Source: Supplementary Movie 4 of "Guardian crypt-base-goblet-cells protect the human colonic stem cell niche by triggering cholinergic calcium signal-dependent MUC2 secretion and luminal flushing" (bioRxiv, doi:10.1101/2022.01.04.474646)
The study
The authors use human colonic crypts and crypt-like organoids grown in Matrigel to study how cholinergic input acts on cells at the crypt base, including mucus-storing goblet cells and stem cells.

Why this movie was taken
To follow goblet cell mucus, the lumen and its contents live in one organoid crypt base before and after carbachol (CCh, 10 µM), an acetylcholine analogue. The organoid carries a heterozygous knock-in of mNEON in MUC2, so green reports the mucin MUC2 (goblet cells; the apical mucus store is called the theca). CellMask Deep Red, a plasma membrane dye, is shown in magenta; in part of the movie its display is deliberately saturated over the cells so that faint particles in the lumen can be seen. Confocal; methods state one image per 10 s, about 5 min before and 15 min after CCh. Left: images, with a text label that changes between sections. Right: a plot against time (0-1000 s axis) of luminal mNEON (green), luminal cross-sectional area, CSA (red), and particle displacement in µm (cyan); an arrow marks CCh. The same period may be replayed in different sections. Scale bar length not stated for the movie.

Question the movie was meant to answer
Do the MUC2-mNEON signal, the thecae, the lumen and the particles in it change after CCh, and if so how and when?

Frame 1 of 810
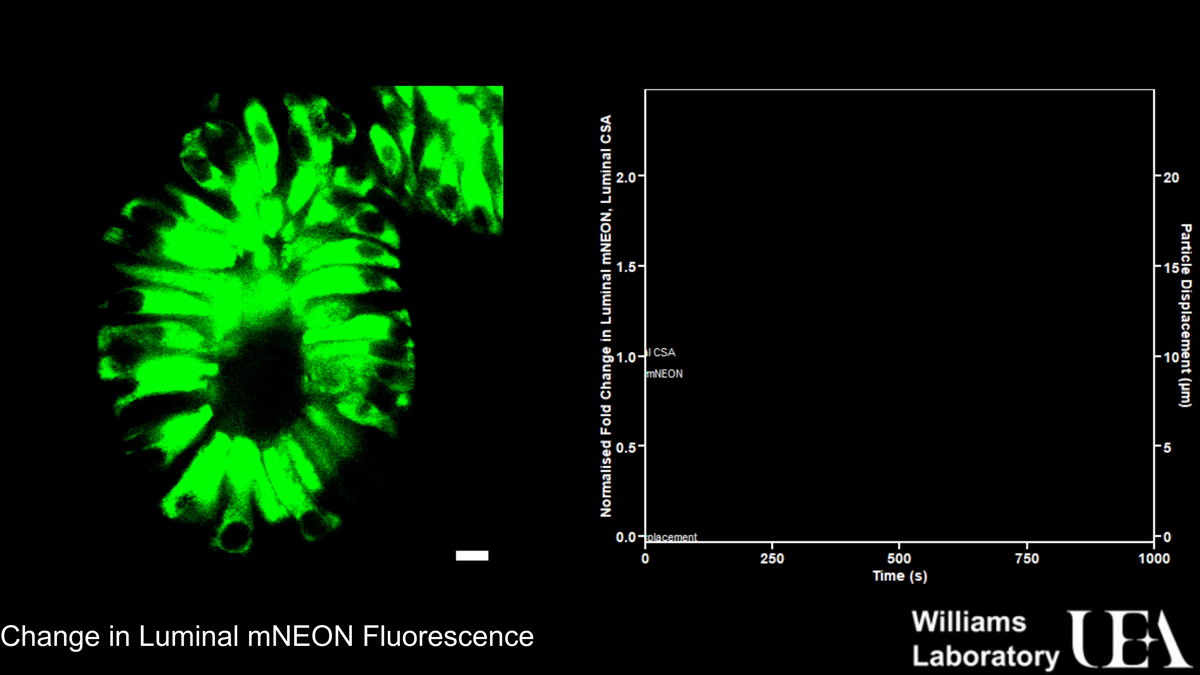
This organoid crypt base is resting, with its goblet cells loaded with mucin and its lumen holding little of it. The epithelium is a single layer of tall cells around a closed lumen, their bases facing the Matrigel. MUC2-mNEON fills broad apical thecae that taper toward the lumen. Weaker signal surrounds the dark basal nuclei, probably newly made MUC2 in the ER. The dark gaps between goblet cells probably hold MUC2-negative cells, including stem cells, though this marker cannot identify them.

MUC2 is stored condensed in granules. In other work, acetylcholine acts through muscarinic receptors to raise cell calcium, which triggers granule exocytosis and also chloride and fluid secretion; released mucin then hydrates and swells. Carbachol will test whether this crypt base does the same, and whether mucin release, lumen size and particle movement change together.

The plot has only just begun, so this is the pre-CCh baseline. Most of the open lumen is nearly free of mNEON, so little tagged mucin has accumulated there. The hazy signal at its upper end could be mucin secreted earlier or thecae lying just out of focus. Many thecae are displayed at saturation, so modest losses of stored mucin would be hard to see; rising luminal signal should be the more sensitive sign of release.

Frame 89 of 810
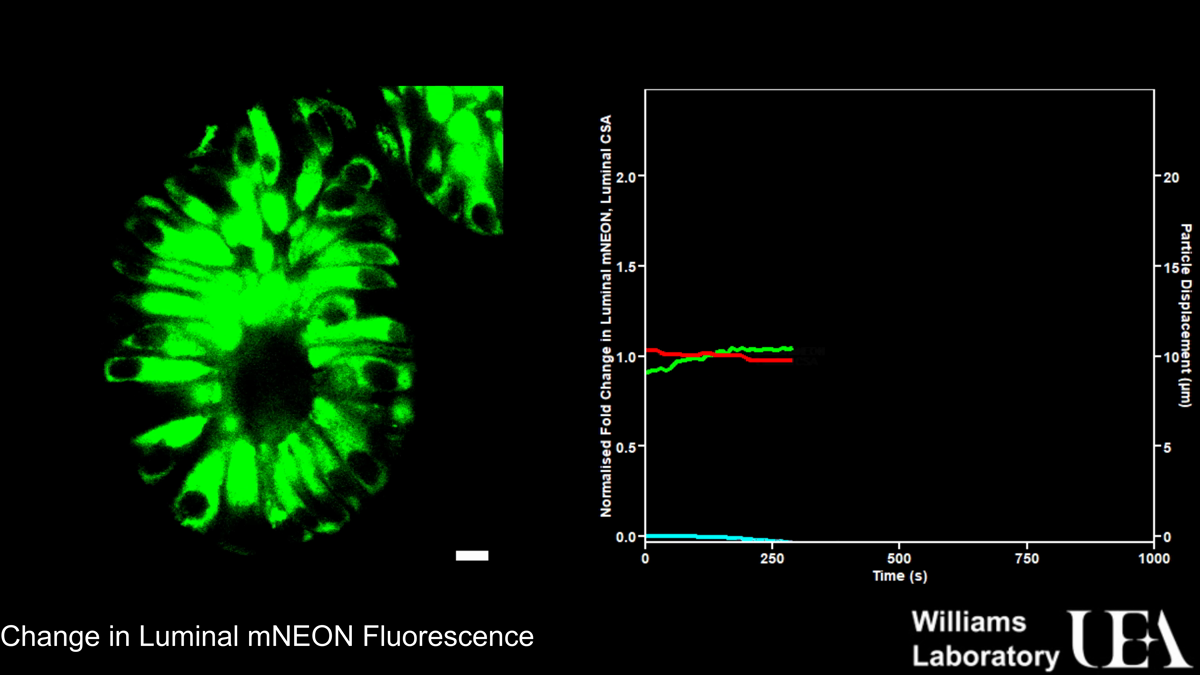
The crypt base stays essentially unstimulated through these nearly 300 s. No CCh arrow has appeared, the goblet cells keep full thecae, and no cell visibly empties. Luminal mNEON creeps from about 0.9 to 1.04 of baseline, with most of the rise in the first 170 s or so before it levels off. Luminal CSA slips from about 1.03 to 0.97, and the particles barely move, drifting slightly below zero.

Slow constitutive mucin secretion could explain the small mNEON rise. More likely, much of it reflects the organoid shifting through the optical section: nuclei and cell bodies appear on the upper and right sides while other cell profiles fade, so different parts of the same cells are being sampled and more out-of-focus theca light may enter the lumen. The shrinking CSA and the mNEON plateau also argue against ongoing fluid secretion or a mucin burst. A real CCh response must therefore exceed this drift of roughly 15% in mNEON and 6% in CSA.

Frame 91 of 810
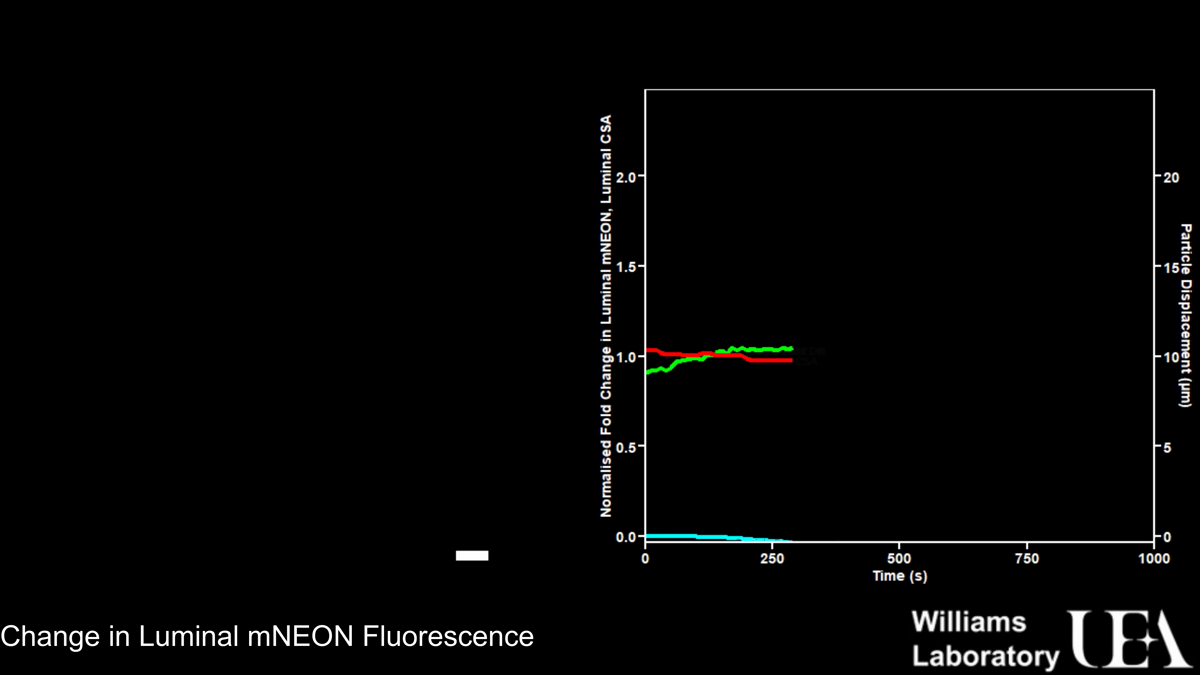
The crypt base shows no biological change here. Every goblet cell disappears at once, along with the adjoining epithelium, while the traces stay at about 290 s, so this is a blank image and not mucin discharge or loss of MUC2-mNEON. Even a massive secretory burst would leave released mucin in the lumen and MUC2 signal around the nuclei.

The blank falls near the planned end of the 5 min baseline, so it probably marks the break for adding CCh, although no arrow has appeared yet. The last resting state is therefore luminal mNEON near 1.04, CSA near 0.97 and particles essentially still. If CCh is being added, it must still diffuse through the Matrigel to reach the cells' basal side. Handling could also shift the focus, so a step straight after the gap would be weaker evidence of secretion than a change that builds over successive images.

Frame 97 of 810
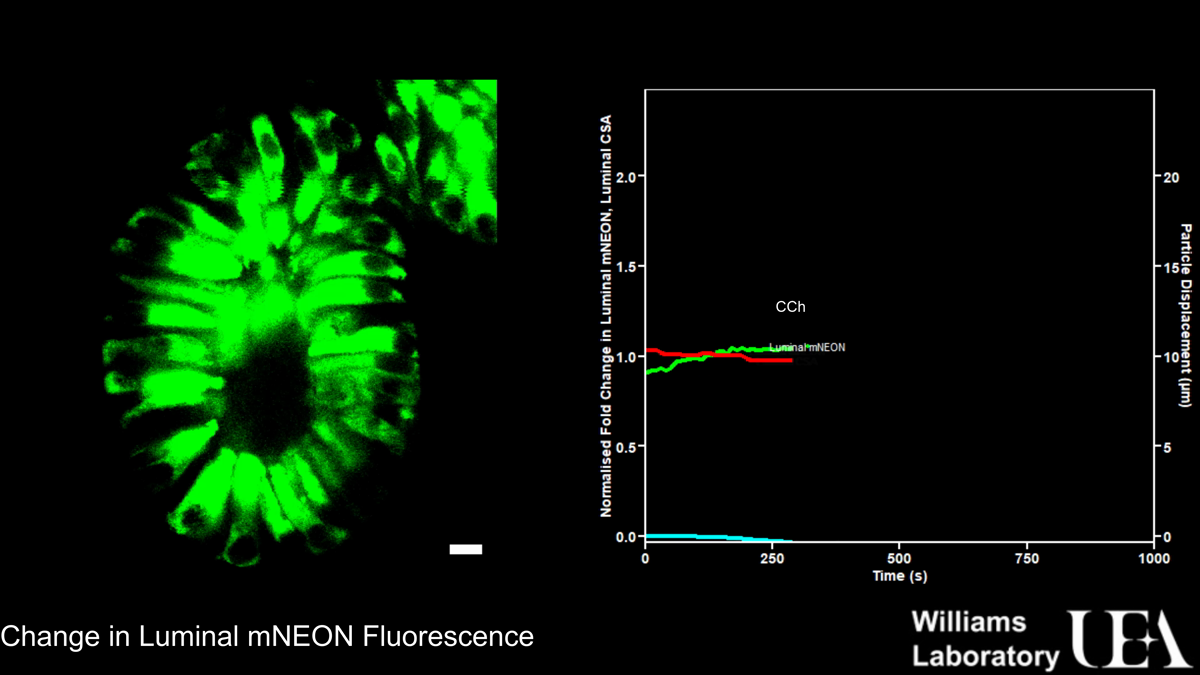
The crypt base is already about 30 s past the CCh mark and shows no clear secretory response yet. CCh is labelled at about 290 s, which supports the earlier guess about the break, and the image returns at about 320 s after two blank time points. The goblet cells reappear with packed thecae, most of the lumen below the haze is nearly free of MUC2-mNEON, and the luminal mNEON trace resumes near 1.05, within the baseline drift. CSA and particle traces stop at about 290 s, so they say nothing about the response yet.

A lag is plausible: CCh must reach basolateral muscarinic receptors, raise calcium and trigger granule fusion, and released mucin must then spread into the lumen. A few thecae end in narrow tips at the lumen, probably the apical sites where mucin would exit, but none visibly discharges.

The tissue moved during the gap. Cell edges near the top of the organoid are torn by motion, and the cell profiles match the start of the baseline better than its end. Only a luminal rise that builds within this new plane can therefore be credited to secretion.

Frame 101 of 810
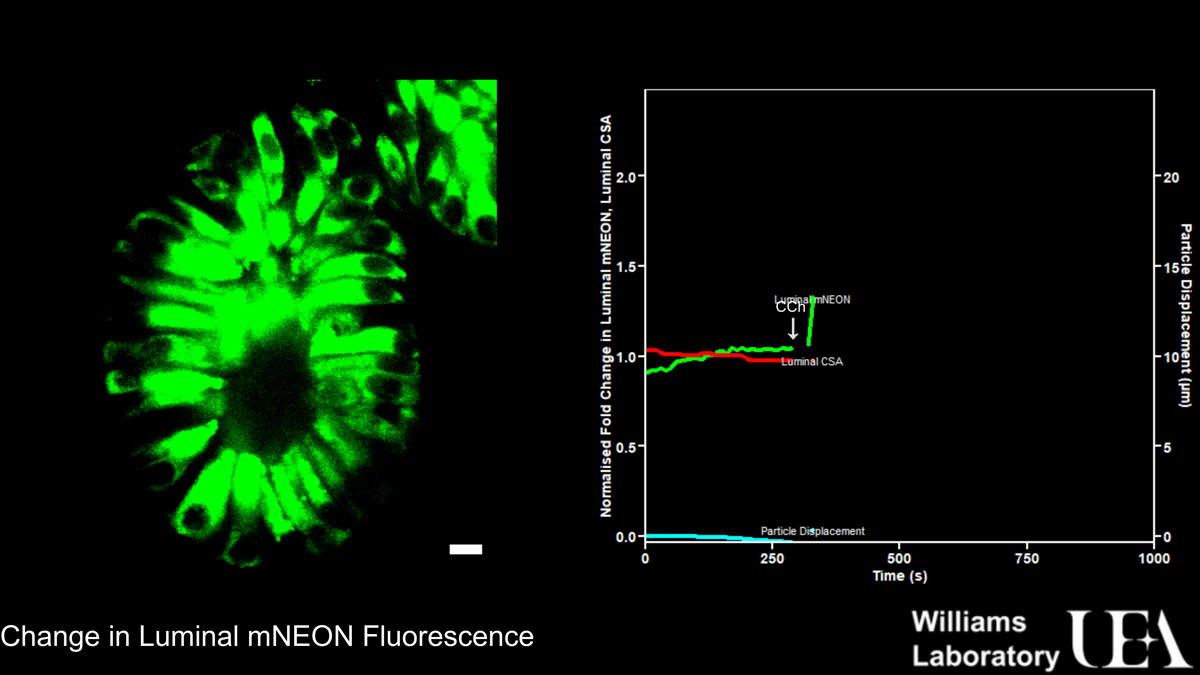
The crypt base now gives its first sign of a CCh response: luminal MUC2-mNEON rises from about 1.05 to 1.33 in roughly 10 s, about 40 s after the arrow at 290 s. This exceeds the whole baseline drift, and a faint haze now spreads through the previously dark lumen. Goblet cells are probably beginning to release mucin by calcium-triggered granule fusion, with some of it dispersing as it hydrates. In another organoid of this study, CCh-evoked calcium reaches goblet cells within about 10 s of their neighbours, so spread of the calcium signal could fit easily inside this lag. The thecae still look packed and none visibly empties, but their saturated display would hide partial loss.

The step is not yet proof of secretion. Some cell profiles change slightly over the same 10 s, so the tissue is still settling and a little more out-of-focus theca light may reach the lumen. That change is much smaller than the one across the CCh gap, which makes sampling a weaker explanation for so large a step. A sustained further rise would favour secretion. CSA and particle displacement have no post-CCh curve yet.

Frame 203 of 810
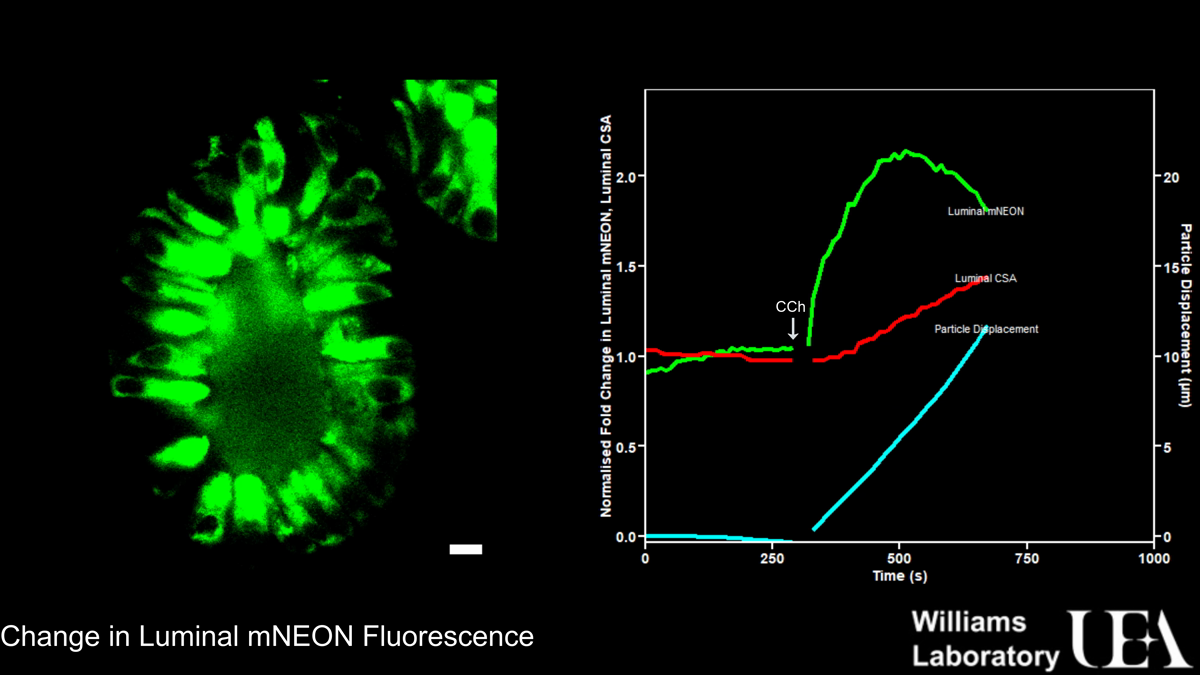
CCh has driven the crypt base into a secretory response, with mucin release leading and luminal expansion following. Luminal MUC2-mNEON climbs steeply to about 2.1 near 510 s, and its sustained rise now favours exocytosis over the focus shift I worried about. Stored mucin falls as the lumen brightens: nearly every theca in the plane shrinks, by about a tenth in some cells and by half or more in others, and several in the upper right wall turn from solid to dim and patchy. The goblet cells therefore all seem to take part, but unequally; bleaching and residual drift add to the apparent loss.

CSA stays flat until roughly 360 s, then rises steadily to about 1.43. That lag probably reflects chloride-driven fluid entry and mucin hydration. Particle displacement is already climbing at its first post-CCh point and reaches about 11.5 µm, speeding up slightly; fluid flow or expanding mucin could be carrying the particles.

After 510 s mNEON falls to about 1.8 as CSA grows by a similar proportion. If the trace is mean intensity, dilution alone could explain this as release slows, though bleaching may contribute.

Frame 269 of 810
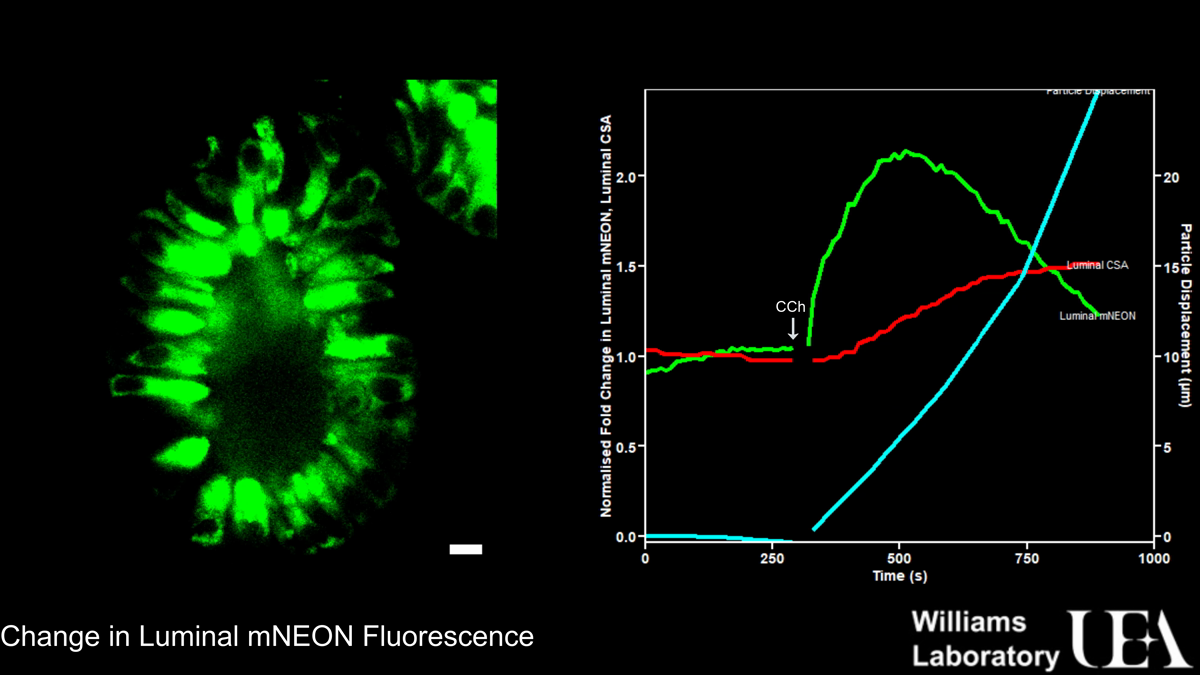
The crypt base has moved past its mucin burst into a clearing phase. Luminal MUC2-mNEON falls steadily from about 1.8 to 1.2 by roughly 890 s, while CSA gains only from 1.43 to 1.51 and nearly plateaus. Dilution by expansion in this plane, my earlier explanation, is now too small to account for the loss. Bleaching is probably not the whole answer either: the lower lumen darkens most, the upper lumen loses proportionally less and keeps a diffuse mucin streak, and weakly labelled cells dim more slowly than the lumen.

Fluid entering the base is probably displacing released mucin toward the upper lumen or out of the section, with too little new release to replace it. Particles fit continued flow: they reach about 25 µm, and their speed rises about 1.7-fold, from roughly 0.04 to 0.07 µm/s, after 745 s. That kink could reflect faster local flow or a change in which particles are tracked. The thecae go on shrinking, mostly more slowly than before, and none visibly refills. Many still hold bright mucin at the end, so the response looks partial.

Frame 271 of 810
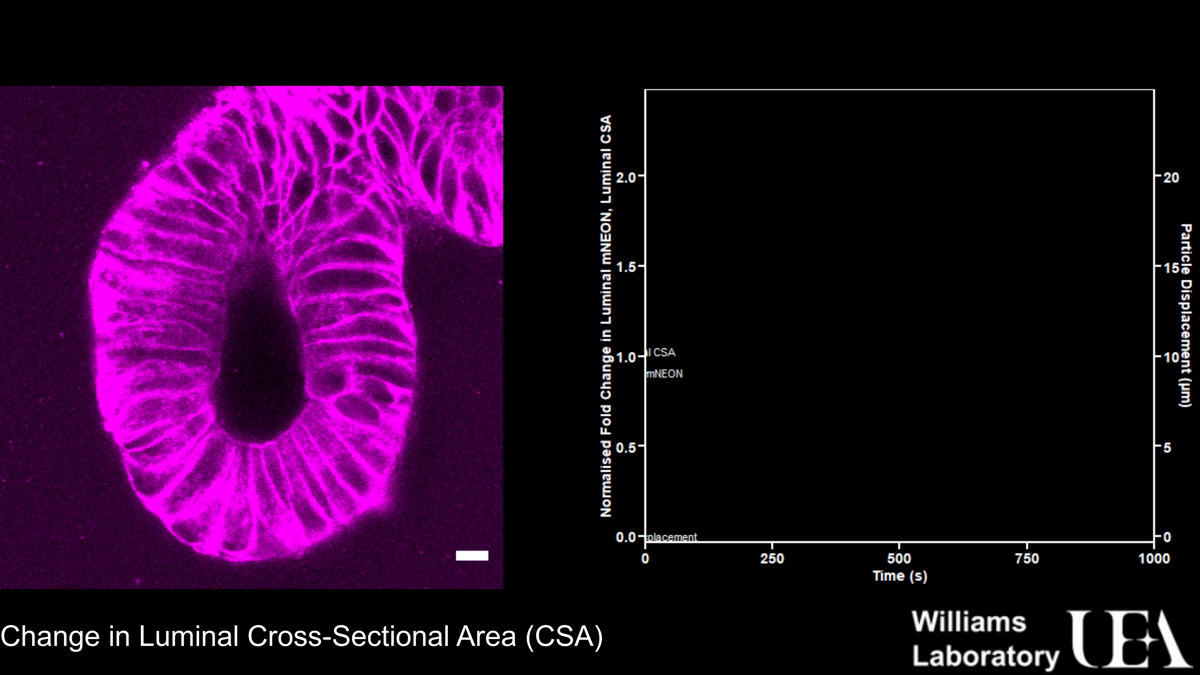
The crypt base has not collapsed or reversed its CCh response: the plot has restarted at 0 s, so this replays the resting state, now with CellMask outlining every cell. Its narrow, teardrop-shaped lumen is the starting point for the CSA rise to about 1.5 already seen.

Tall membrane outlines fill the wall without breaks, confirming that the MUC2-dark gaps hold other cells, though not their type. The lumen is darker than the faintly labelled medium outside, so the epithelium probably keeps the dye out. A sealed wall like this could trap secreted fluid and be stretched by it.

At its upper end the lumen narrows into a cleft roofed by obliquely cut cells. The early haze there was therefore probably partly out-of-focus thecae, and cleared mucin may have left this plane. The adjoining epithelium is continuous with this crypt base, so both probably belong to one organoid whose lumen may extend beyond this section.

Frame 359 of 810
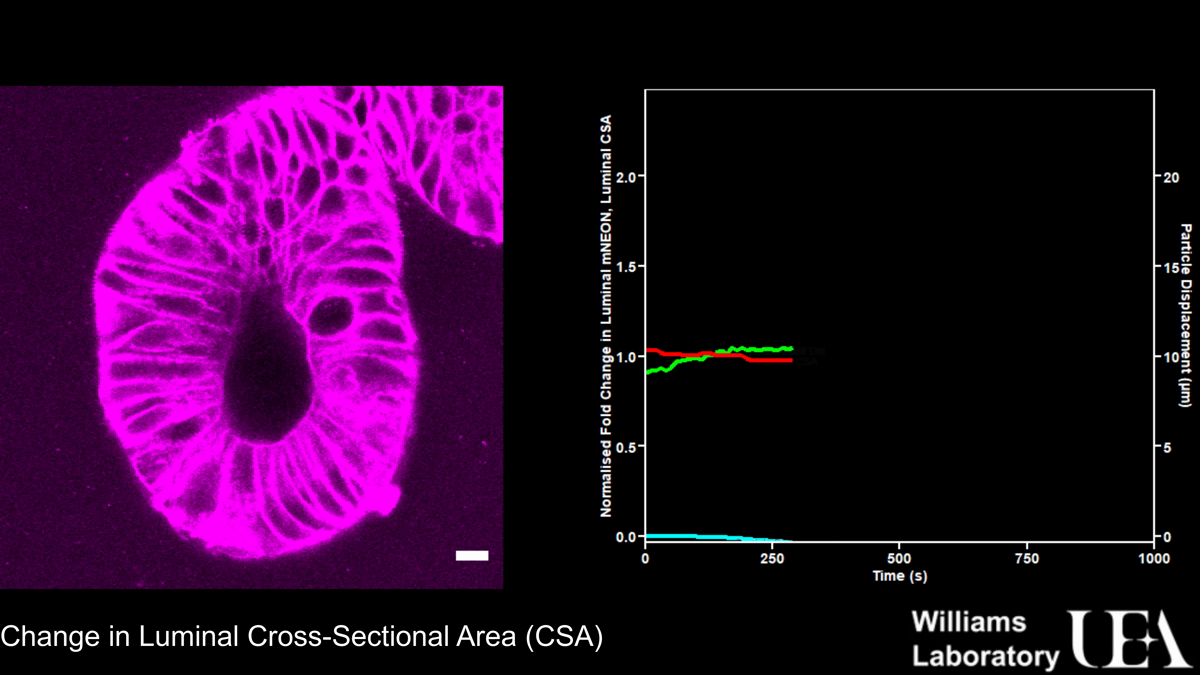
The resting crypt base shows no net fluid secretion through this replayed baseline: the luminal CSA trace slips from about 1.03 to 0.97 and particles hardly move. In this plane the lumen nevertheless becomes shorter and rounder and loses about a quarter of its outline, as its upper cleft gives way to obliquely cut cells while the lower part keeps its width. A dark, membrane-bounded oval also emerges in the right wall from about 50 s and keeps growing to the end of the baseline, while a rounded profile below it fades. The MUC2-mNEON section showed a labelled rim around a dark centre there, so the oval is not a packed theca; it could be a rounded cell or a large nucleus. Its gradual growth and the exchange of profiles are better explained by tissue shifting through the optical section than by a cell rounding for mitosis.

Much of this shift coincides with the early mNEON rise, supporting my view that sampling contributed to that drift. The CSA decline may likewise reflect a changed plane. CellMask still outlines an unbroken wall around a dark lumen, consistent with an intact seal.

The plane matters for any later comparison: expansion should be judged against a resting image with the same cell profiles, not simply the last one.

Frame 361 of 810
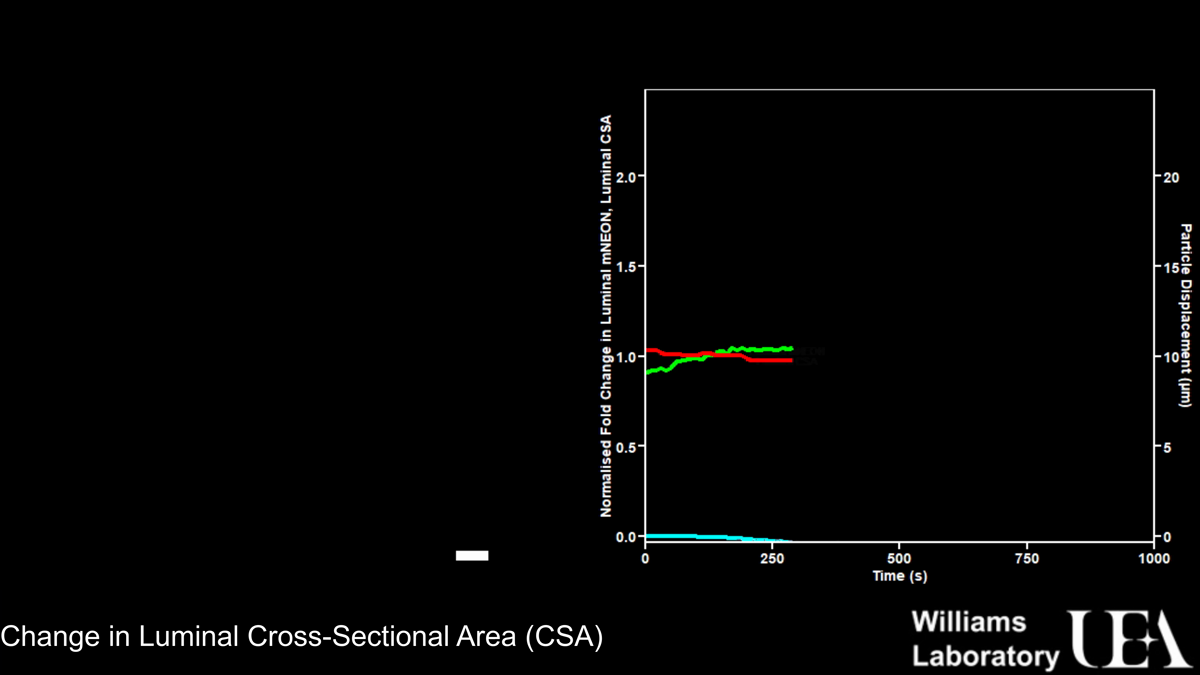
The crypt base shows no biological change here: CellMask vanishes from every membrane at once while all three traces stay at about 290 s, so this is a blank image, not cell loss or dye washout. The same blank came at this same time point in the MUC2-mNEON section. It therefore belongs to the image series and fills the roughly 30 s gap around CCh addition.

The last resting view is a rounded, sealed lumen with CSA near 0.97. Because the CSA trace stayed flat until roughly 360 s in the first showing, an immediate change in lumen shape when the image returns would point to a focus shift, not fluid secretion. The membrane outlines can then show whether expansion shortens the cells around the lumen or pushes the whole wall outward.

